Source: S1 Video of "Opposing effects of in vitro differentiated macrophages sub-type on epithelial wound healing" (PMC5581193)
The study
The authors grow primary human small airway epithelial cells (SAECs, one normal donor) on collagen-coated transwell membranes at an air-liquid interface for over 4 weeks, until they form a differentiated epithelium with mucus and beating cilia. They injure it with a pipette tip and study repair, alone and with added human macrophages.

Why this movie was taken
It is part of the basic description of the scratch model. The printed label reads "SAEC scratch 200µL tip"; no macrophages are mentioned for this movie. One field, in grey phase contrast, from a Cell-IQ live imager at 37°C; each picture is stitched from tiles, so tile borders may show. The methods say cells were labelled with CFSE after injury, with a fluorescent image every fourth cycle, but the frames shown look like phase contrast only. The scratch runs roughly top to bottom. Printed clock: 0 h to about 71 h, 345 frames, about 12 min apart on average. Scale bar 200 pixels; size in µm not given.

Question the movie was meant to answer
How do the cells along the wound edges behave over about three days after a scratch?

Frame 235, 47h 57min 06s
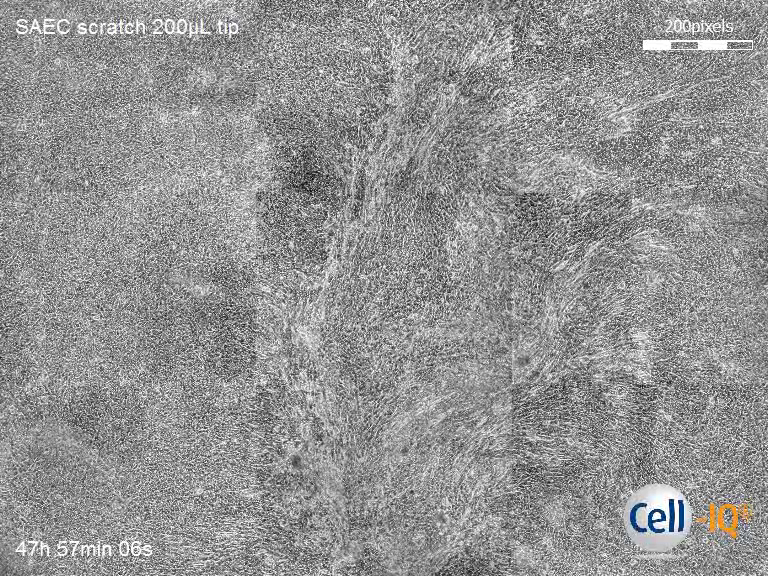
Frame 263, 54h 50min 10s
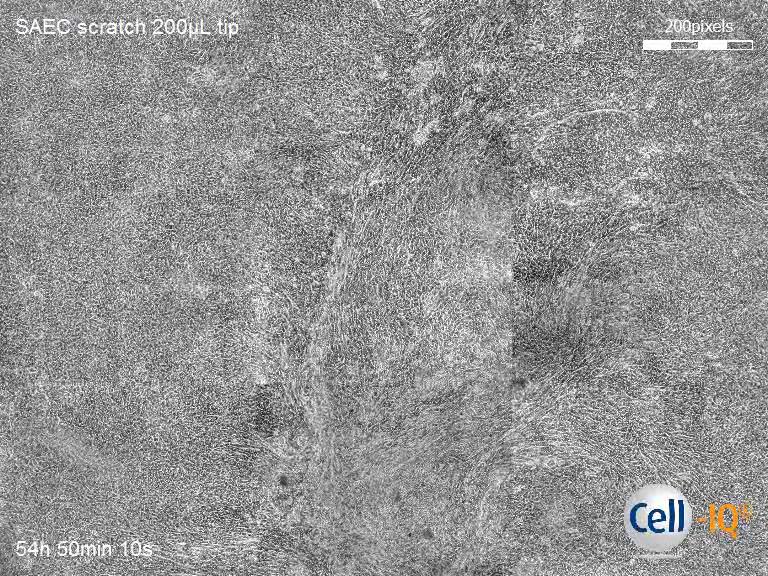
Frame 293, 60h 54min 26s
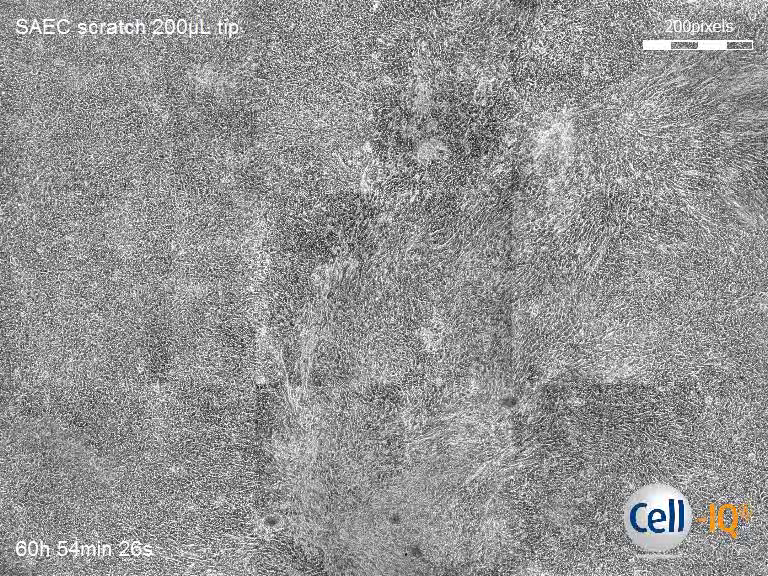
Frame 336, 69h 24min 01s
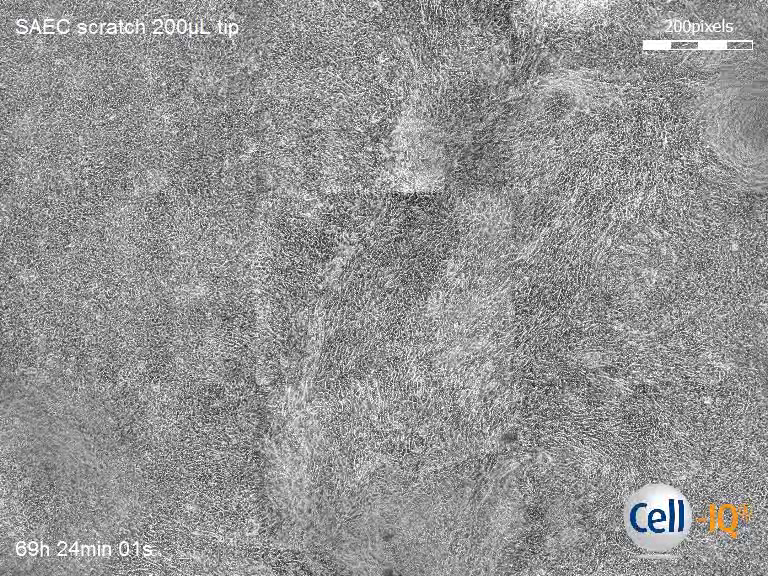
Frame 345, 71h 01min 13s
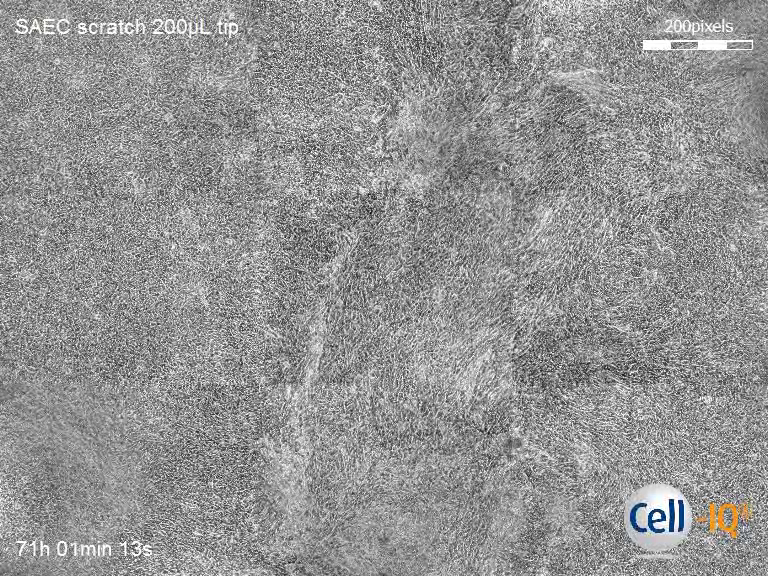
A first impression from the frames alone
A concentric whorl forms in intact tissue about a day after closure and is carried outward. Seen: by frame 315 concentric streaks surround a darker centre beside the fan of inward-pointing streaks. The structure then moves outward and is nearly lost from view by 71 h. It lies far from the cut and appears after the flow reverses. Inference: it may be a vortex-like orientation defect where opposing flows meet. It could instead be a fluid-filled dome or raised fold, which would also give rings and a dark centre; airway epithelia pump ions and fluid and can form domes. The second reading would be evidence of regained barrier and transport. Rotation is not resolved.

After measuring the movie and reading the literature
A ringed patch appears in healed airway sheet
More than a day after a scratch in a lab-grown human airway lining had closed, one patch of ring-like streaks appeared away from the cut, became blurred and moved outward, and the movie cannot show whether it is a raised fold, a fluid-filled dome, mucus or a flat swirl of cells.

The test that would settle this, depth imaging with or without blocking ion transport, is impossible on this movie. What follows is a confirmed sight with an uncertain cause.

A differentiated small airway epithelium was scratched; the authors put closure at about 30 h. In S1 Video, one patch of concentric streaks becomes clear at 64h43 in the right-hand sheet, away from the cut. Its tangential order at a fixed centre rises from near zero to 0.23, against a random-centre maximum of 0.13. Other structures, notably wound edges, can score as high in a free search, so the time course and the plain view matter more than the score. The patch then moves outward by some 25-30 px while its visible area shrinks at the field edge. Nearby tissue moves the same way, having earlier moved toward the seam; whether the rings came after or during that reversal is unresolved.

The patch is blurred. A fixed grain, probably the membrane pores that the Methods mention, fades under it and partly returns where it leaves. This suggests something thick, raised or refracting passing over the membrane. It is not proof: the grain is also lost along the old wound, where no ring is seen, and it had begun to fade before the rings formed. Rotation could not be measured across the 40-min gaps, though an artificial turn was recovered, and the winding number is unstable. A slow flat swirl remains possible.

Does it repeat? A second soft, rounded patch grows late in the left sheet but is not ringed by measurement. The only other movie shows one ring by eye, not above its background score. One 72 h confocal picture in the paper contains an undiscussed rounded nuclear whorl about 170 µm wide. None of these was tested for height.

I therefore put a raised or thickened structure at about 0.5, a fluid-filled dome at about 0.2, with mucus, flat swirl and imaging effects as live rivals. Restored barrier or pumping is untested; the paper's TEER stops near 44 h. Domes in confluent epithelia are long known (PMC10690596). What may be new is a moving one after scratch repair on a porous membrane, but that rests on one ringed patch. A z-stack at 65-70 h, with mucus washed off, would decide.

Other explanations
1. Flat vortex or orientation defect where flows meet (about 0.2). For: tangential streaks, flow reversal nearby, +1 winding in 3 frames at small radius. Against: winding mostly not +1, blur not explained. Rotation is untested across the 40-min gaps, so its absence is not evidence. It can coexist with a raised patch.
2. Mucus, liquid or other material on the apical surface (about 0.2). For: mucus-producing ciliated culture; such a layer would blur cells and grain. Against: streak texture correlates at 0.62-0.68 over about 10 min with little turn, so it is not fast rotation; video compression may inflate that value. Slow or static mucus is not excluded.
3. Multilayering or overgrowth without lifting (included in the 0.5). For: Ki67 mRNA rises to 72 h, and grain is lost along the seam as well. The onset was gradual (precursor from frames 265-295), so timing does not exclude it.
4. Tile, focus or compression artefact (about 0.1). For: the right patch's lower limit (y 196-206) and the left patch's upper limit at frames 325-330 (y about 380) lie near likely tile seams, and focus varies between bursts. Against: curved edge, displacement, and the ring centre moving. The tile layout was judged by eye, not measured.

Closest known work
PMC10690596 (passages opened), the nearest: highly confluent epithelial layers spontaneously form fluid-filled domes through apicobasal pumping and peel from a solid substrate; it cites domes in many fluid-transporting epithelia. Same: rounded patches in a confluent epithelium, if this patch is a dome. Differs: no wound, no moving dome, no porous membrane. Left as new: one ringed, blurred, outward-moving patch in a scratched ALI airway culture, nature unknown.
Abstracts only, not opened: PMC6398478 (MDCK layers detach from curved walls under contractile stress); PMC4975472 (swirling mucus flow in bronchial cultures, rival 2); PMC7026004 (unjamming of bronchial ALI layers after irradiation). Ten title-and-abstract searches found no closer match, which is weak evidence of absence.

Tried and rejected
Fine-grain displacement tracking gave false zero motion because static grain dominated, even after median subtraction; coarse-band tracking replaced it. Rotation by polar correlation failed across gaps although its control worked. The left patch scored 0.08-0.12, no better than control regions, so a ring there is rejected. Stillness of the left sheet around that patch was not measured with the coarse band and is no longer used as evidence. Fixed-grain loss as a specific sign of lifting was rejected because the seam shows it too. A growth figure from the lowest left-patch value was dropped because that area fluctuated.

